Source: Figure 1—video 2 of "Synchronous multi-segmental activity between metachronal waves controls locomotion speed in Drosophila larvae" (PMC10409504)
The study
The authors film freely crawling third-instar Drosophila larvae, measure body and muscle movements at different speeds, and study the neurons that act on those muscles.

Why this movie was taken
It is one of two side-view examples, one fast and one slow; this is the slow one. An unrestrained wandering third-instar larva crawls on a 1.5% agarose plate darkened with ink. sr-Gal4 drives GFP in tendon cells, so the bright marks (greyscale) show where body wall muscles end. The coloured dots are not fluorescence: they appear to be muscle-end positions tracked with DeepLabCut. The paper tracked transverse muscle LT2 and longitudinal muscles DO1 and VL4. No colour key is given; from position, the paired yellow-orange dots are probably the two ends of LT2 in successive segments, the upper row DO1 and the lower row VL4. Recorded at 30 Hz; the plate was moved by hand to keep focus. Playback speed is not stated; no clock or scale bar is visible.

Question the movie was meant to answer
How do the lengths of the transverse and longitudinal muscles change in each segment during crawling, and how are these changes timed relative to each other?

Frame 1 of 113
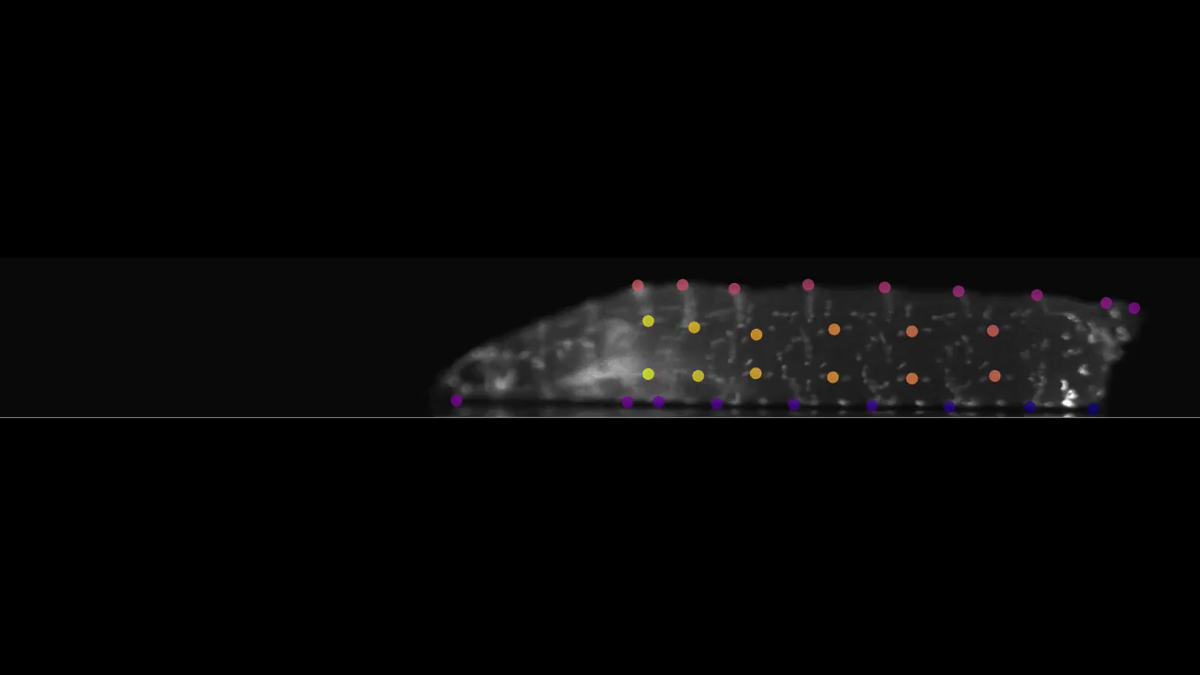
A Drosophila larva crawls by sending a wave of muscle contraction along its segmented, fluid-filled body, from tail to head when moving forward. Segmental motor neurons in the nerve cord drive the muscles, which pull on the cuticle through the tendon cells marked here by sr-Gal4-driven GFP. Longitudinal muscles (DO1 dorsally, VL4 ventrally) shorten a segment along the body axis, while transverse muscles such as LT2 run dorsoventrally and squeeze it. Internal fluid couples the two, so one group's shortening can stretch the other. The tracked muscle ends allow their lengths and timing to be compared segment by segment during a slow crawl.

The larva, tapered head leading, appears to be caught with a wave in its front abdominal segments. There, the dorsal and ventral attachment sites are crowded together, at roughly two-thirds or less of the spacing farther back, so DO1 and VL4 are probably contracted. The segments behind are long and evenly spaced, as expected if the longitudinal muscles have relaxed. The presumed LT2 pair just behind the shortened region is the closest together, by about a fifth relative to more posterior segments. LT2 may shorten as its segment re-extends, or this segment's LT2 may simply be shorter than its neighbours'. One frame cannot separate these, nor establish the wave's direction.

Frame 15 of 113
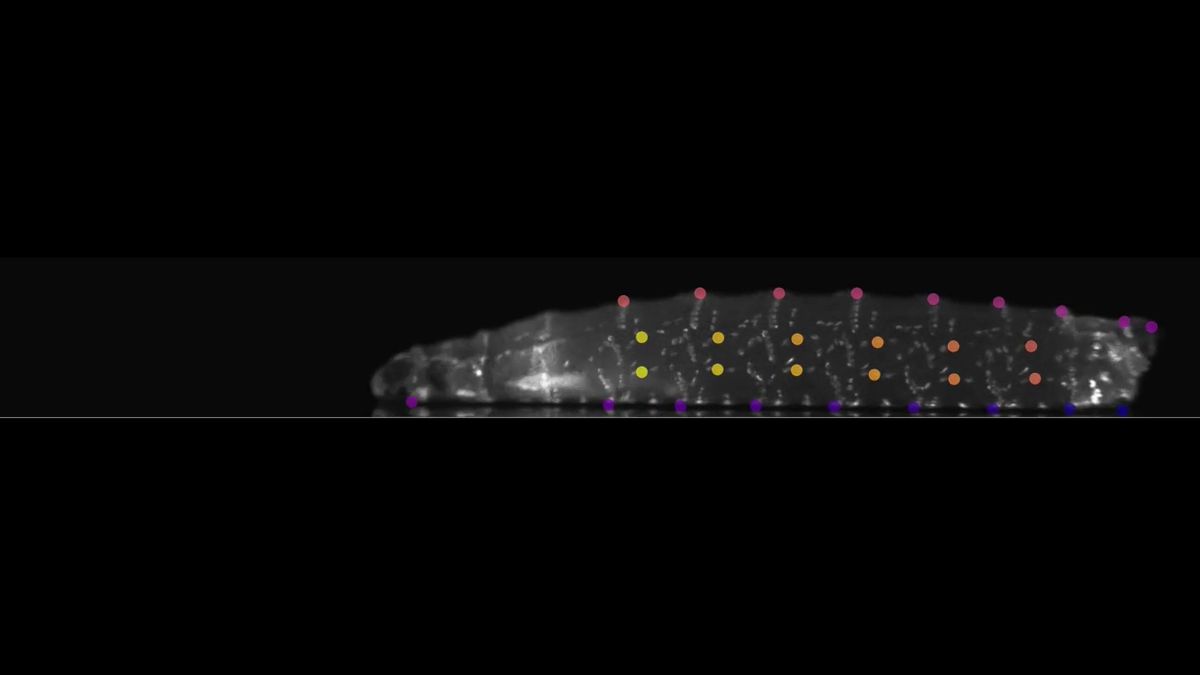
The forward wave finishes at the front of the body and the tail starts the next one, which settles the direction left open earlier. The front abdominal segments re-lengthen first, early in the interval. Their dorsal spacing grows by over half; ventral spacing more than doubles in the foremost tracked segment and grows by about a third in the next, so DO1 and VL4 are being released there. With the mid-abdomen then holding its place, the head and thorax reach forward by about a segment length. Internal tissue, possibly salivary gland, slides forward with them. Late in the interval the hindmost segments shorten, dorsally by up to about a fifth and less ventrally.

LT2 shortens by roughly 20–35% in every tracked segment, quickly at first and then slowly, while most longitudinal muscles stay long. The change is therefore body-wide, and any local LT2 difference behind the wave is small beside it. Body height falls by only about 3–11%. In absolute terms that is about a quarter of LT2's shortening in the second segment but most of it at the front and rear. Shared transverse muscle tone is plausible, but passive narrowing as the body lengthens could contribute. Length alone cannot separate them.

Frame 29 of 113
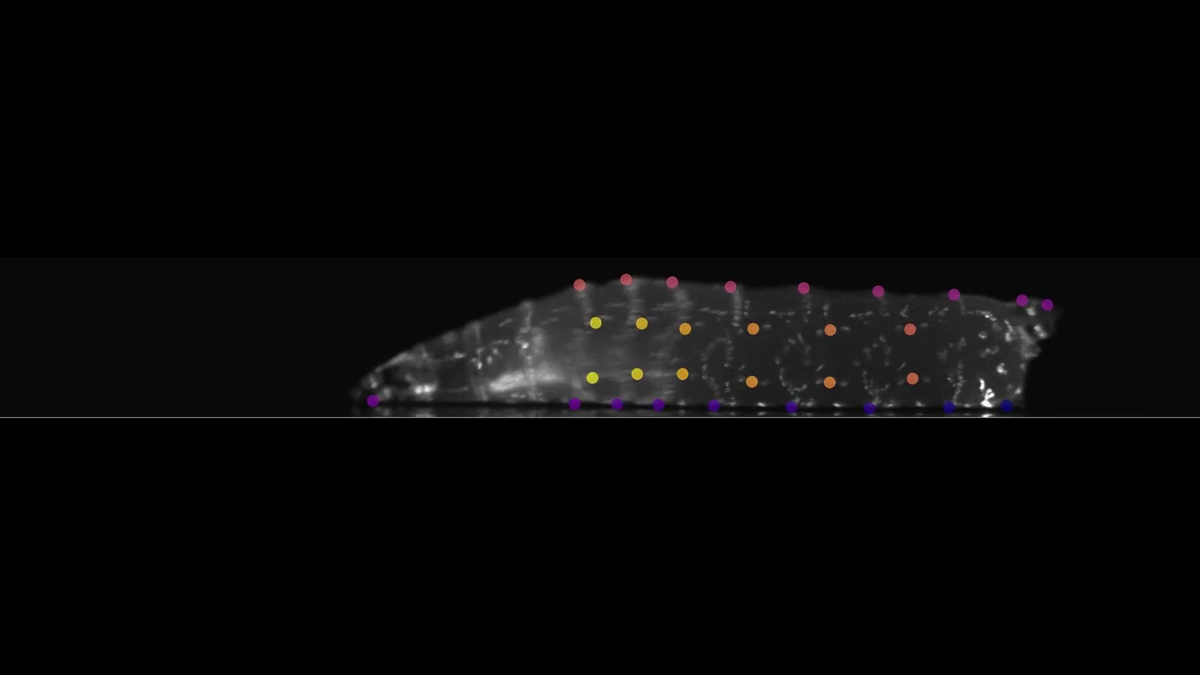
The larva now drives a full contraction wave forward. The tail shortens, lifts briefly and is pulled forward by about one and a half segment lengths, then holds its place from mid-interval. Three or four neighbouring segments are short at once, with spacing down by about 40–55% at the trough. Tail segments re-lengthen as the front abdomen contracts, so DO1 and VL4 are probably recruited and released in sequence. In mid-abdomen the dorsal side shortens slightly before the ventral.

LT2 behaves differently. It lengthens in all six tracked segments almost together, by about 40–65%, mostly early, and then plateaus. Front segments stretch LT2 while their own longitudinal spacing is still long, so local longitudinal shortening cannot be the cause. There the dorsal wall rises by roughly two-thirds or more of LT2's lengthening and carries its dorsal end up, so inflation by fluid displaced from the contracting tail may explain much of it. In mid-abdomen the wall rises only about a third to half as much as LT2 lengthens, which leaves room for a shared release of transverse tone. The head advances by about half a segment during the tail pull, before the wave reaches the front abdomen, as such a push would predict.

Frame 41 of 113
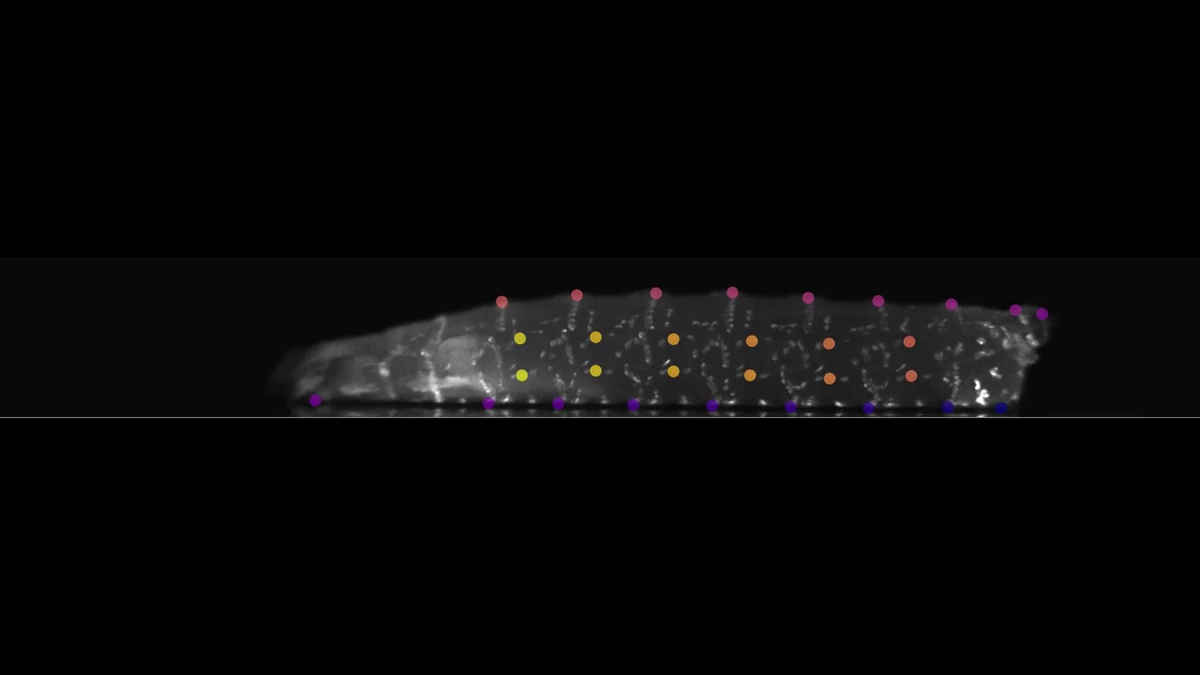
The wave runs out at the front of the larva and the cycle seen in frames 1 to 15 repeats, about 30 frames on. DO1 and VL4 in the front abdominal segments are released in sequence: the foremost tracked segment is shortest around frames 31 to 33, then re-lengthens by frame 35, its ventral spacing doubling. The thorax compresses as this segment moves up. The head then edges forward from about frame 34 and shoots ahead around frames 39 to 41, by about a segment length in all. In that last burst visceral tissue slides forward past thoracic tendon marks that move much less, like a piston.

LT2 shortens by about 27–36% in all six segments, mostly by frame 35, with the front two starting slightly late. Behind the wave, longitudinal spacing is already long and steady, so passive thinning from local stretch cannot explain it there. Most of the shortening also precedes the head's fast advance. In mid-abdomen, height falls by only a third to just over half as much as LT2 shortens, which makes shared transverse recruitment likely. In the front two segments the dorsal wall falls as far as LT2 shortens, so deflation there, as the front re-expands lengthwise, could account for much of it.

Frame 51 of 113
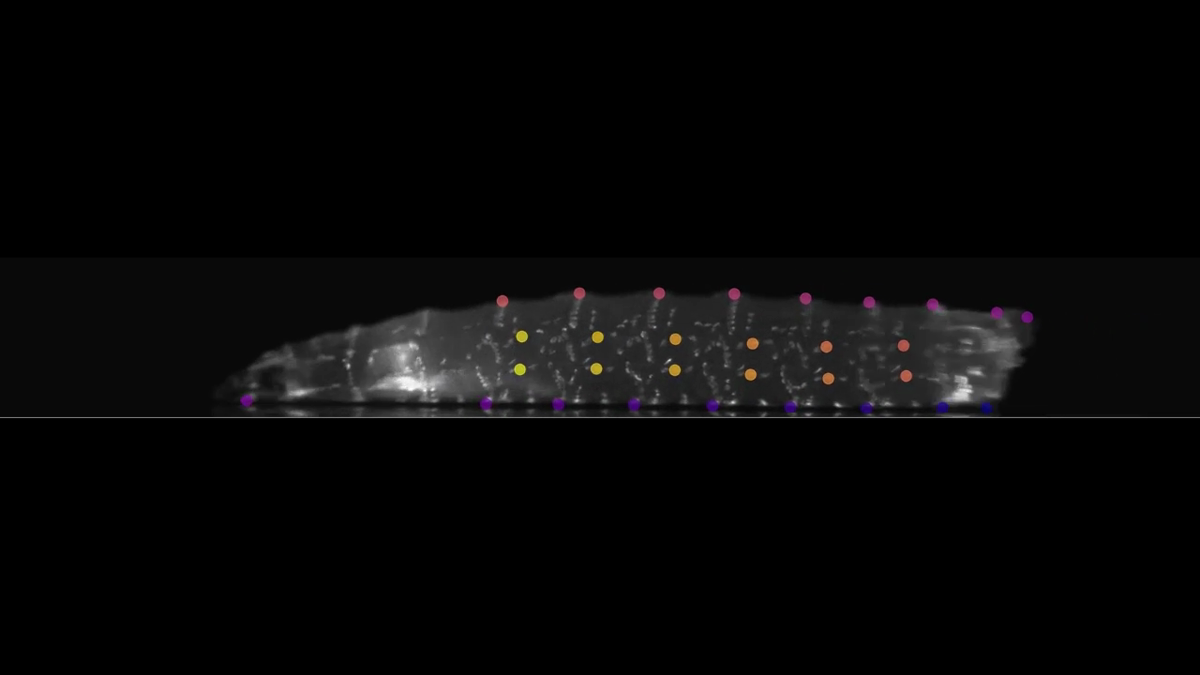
The larva completes its head reach, pauses, then starts the next wave at the tail. The head and thorax shoot forward early, and visceral tissue slides past the thoracic tendon marks with them. The head then stops advancing, and even draws back slightly, through the middle of the interval, while the mid-abdomen stays in place, so this is a quiet gap between waves.

The hindmost segments begin to shorten clearly around frames 48 to 49 and speed up by frame 51. Dorsal spacing falls by about 7–15% in the posterior segments, and ventral spacing by about 3–17%, with the larger drop at the tail end. Over the same few frames the head extends again by about a third of a segment. The tail moves up by only a third of that distance and the viscera hardly move, so active extension of the head is a likelier cause than a push from the tail.

LT2 shortens only another 5–12%, mostly by frame 46, then stays short everywhere. Its lengthening therefore does not begin with the first tail contraction. Sustained transverse tone probably keeps the trunk narrow, and may hold pressure for this extension.

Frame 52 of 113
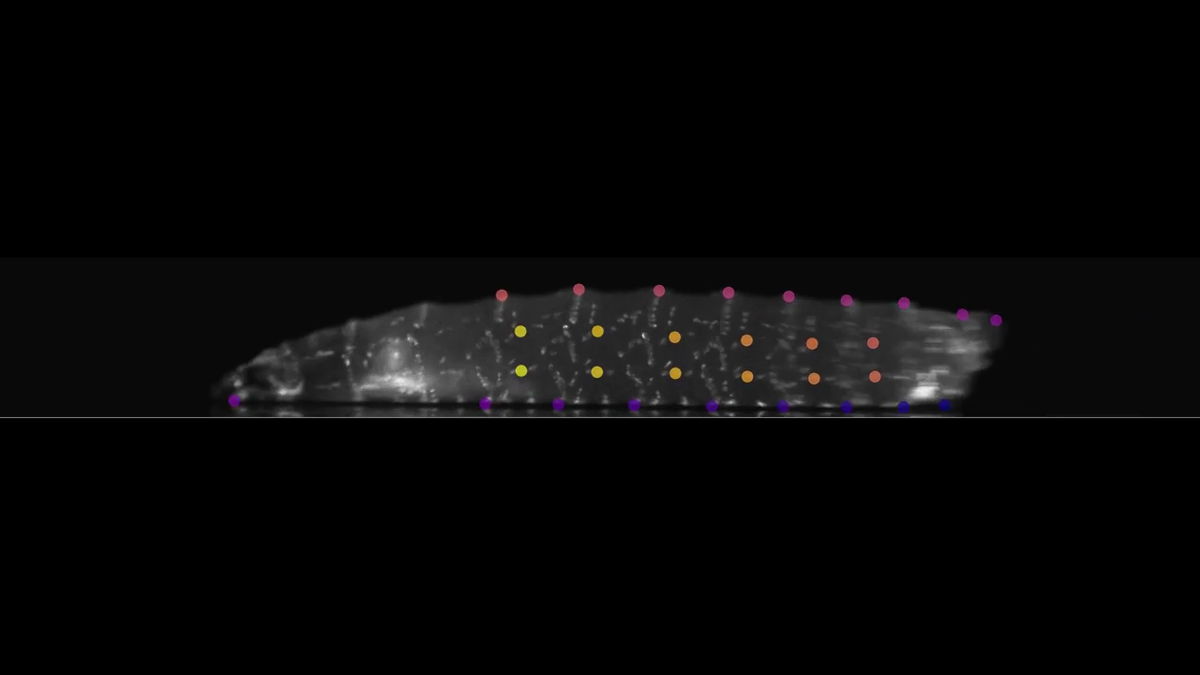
The larva's new wave gathers force at the tail, and LT2 now lengthens along the whole trunk. The tail end is pulled forward by about half a segment, fast enough to smear its tendon cells; the jump is so large that a recorded frame is probably missing here, so this step likely spans two recording intervals. Ventral spacing falls by about a quarter near the tail and by about 9% in the mid-abdomen, where the dorsal side shortens by about 15%. DO1 is therefore probably ahead of VL4 there, as in the previous wave.

LT2 lengthens by about 8–30% in all six segments, most in the front two, where longitudinal spacing is unchanged. Its lengthening thus follows the first tail shortening by only a few frames and runs well ahead of the longitudinal wave.

The front dorsal wall rises as far as LT2 lengthens in the foremost segment and about half as far in the next, so inflation accounts for a good part of the change. Fluid displaced from the tail probably stretches LT2, perhaps as shared transverse tone falls. Viscera also slide forward, while the head moves little beyond its continuing reach.

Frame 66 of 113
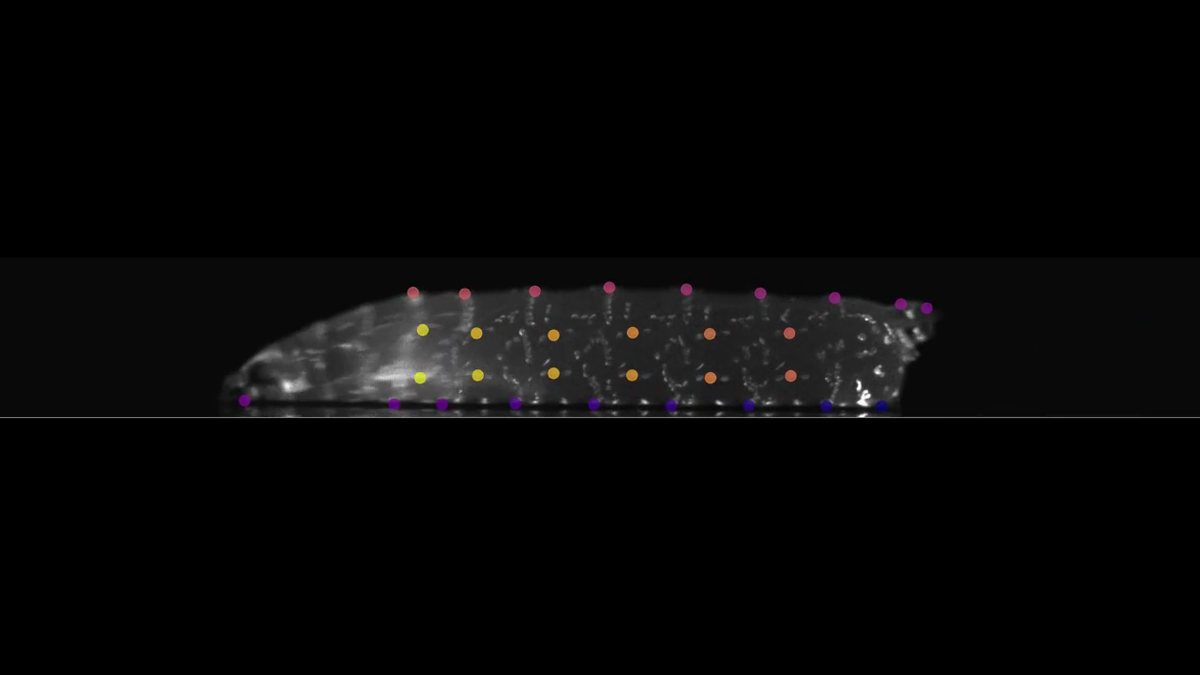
The larva sweeps a whole longitudinal wave from tail to front abdomen, and LT2 lengthens and then shortens around it. The tail is planted by about frame 57; segments behind the wave re-lengthen and stay put while those ahead shorten, so DO1 and VL4 are probably recruited and released in turn. At the trough, dorsal spacing is down about 40% and ventral about 50–60%. By the end the thorax is compressing against an anchored head.

LT2 lengthens further in every tracked segment until about frame 57 and plateaus to frame 61. It then shortens by about 13–22% everywhere while the wave is still in the front. In rear segments this happens at nearly steady longitudinal spacing, and the dorsal wall falls by only about a quarter to half as much as LT2 shortens. That favours shared transverse recruitment, although unseen side-to-side narrowing could contribute.

The head does not advance during this wave and even slips back slightly, while the viscera stop soon after the tail pull. Unlike in the first full wave, displaced fluid therefore probably mainly widens the trunk instead of pushing the head.

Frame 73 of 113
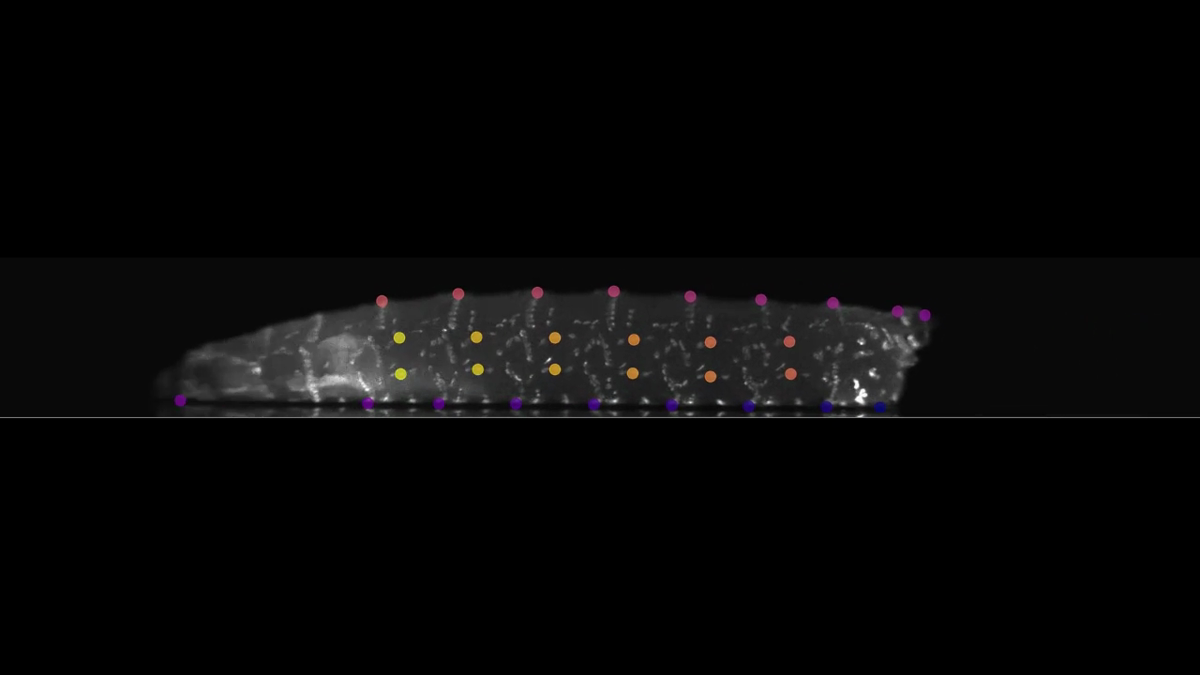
The larva finishes its wave at the front and releases it into a head reach, while transverse shortening continues along the trunk. The foremost tracked segment re-lengthens by about 45–50%: the ventral side is nearly done by frame 68, the dorsal side by frame 70, so VL4 is probably released slightly before DO1 here. The thorax compresses until about frame 69, while the head edges forward. The head then shoots forward, ahead of tendon cells at the rear of the thorax that barely move from frame 71. Visceral tissue slides forward past the stationary ring of tendon cells just behind.

LT2 shortens another 16–26% in all six segments, mostly by frame 71. At least half precedes the head's main advance, and rear segments do it at nearly constant longitudinal spacing, so the reach or local stretch cannot be its sole cause. In the second and third segments the dorsal wall barely falls as LT2 shortens. In the foremost and hindmost it falls by half or more of LT2's change, so lower internal pressure may also contribute there. Shared transverse contraction therefore remains likely, probably helping press fluid into the extending head. The tail has not clearly begun another wave.

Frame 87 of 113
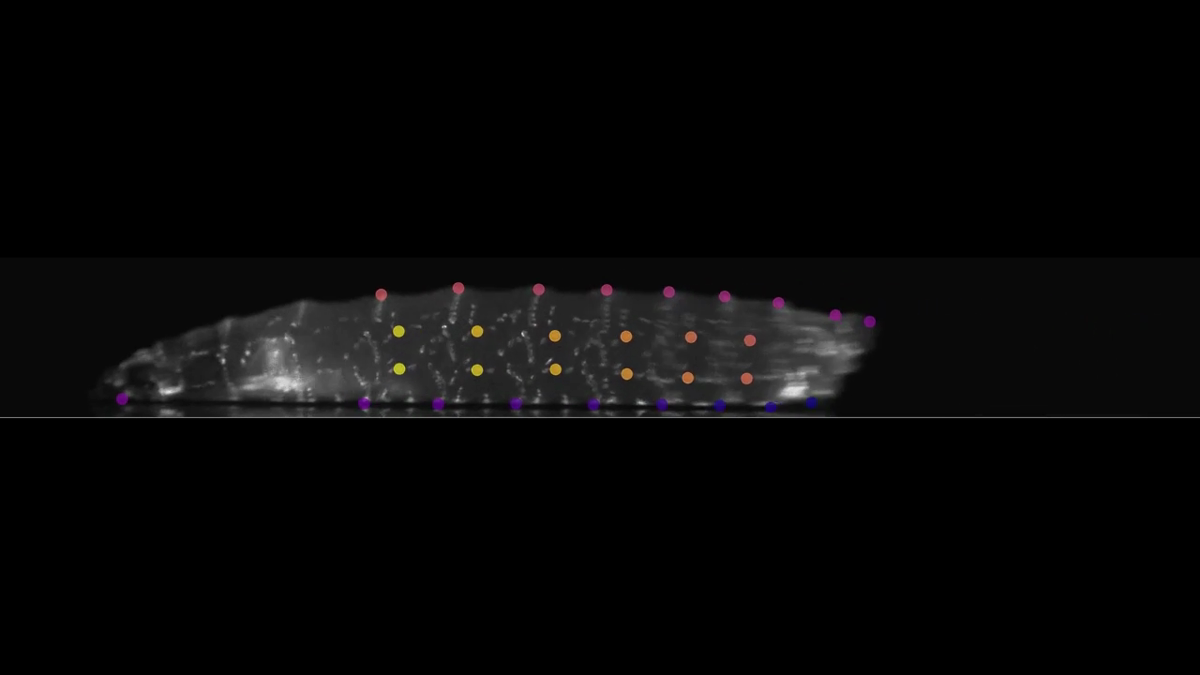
The larva completes its head reach and launches a third wave from the tail. The head advances in two bursts, around frames 73–75 and 80–82, while the mid-abdomen stays planted. The tail barely shortens until frame 82, then is pulled forward by most of a segment length. Behind mid-abdomen, dorsal spacing falls first; by frame 87 posterior spacing is down about 20% dorsally and up to a third ventrally, so DO1 probably leads VL4 again.

LT2 shortens a further 6–15% in all six segments until frame 82. It begins to lengthen with the tail pull and is about 15–40% longer by frame 87, even in front segments whose longitudinal spacing is unchanged. The front dorsal wall rises as far as LT2 lengthens in the foremost segment and about half as far in the next. Displaced fluid therefore probably inflates the front, perhaps as shared transverse tone falls.

During the strong tail pull, visceral tissue slides into the thorax by about a fifth of a segment but the head hardly moves. Both head bursts come before that pull, so active head extension and transverse squeezing are likelier causes of the reach than a push from the tail.

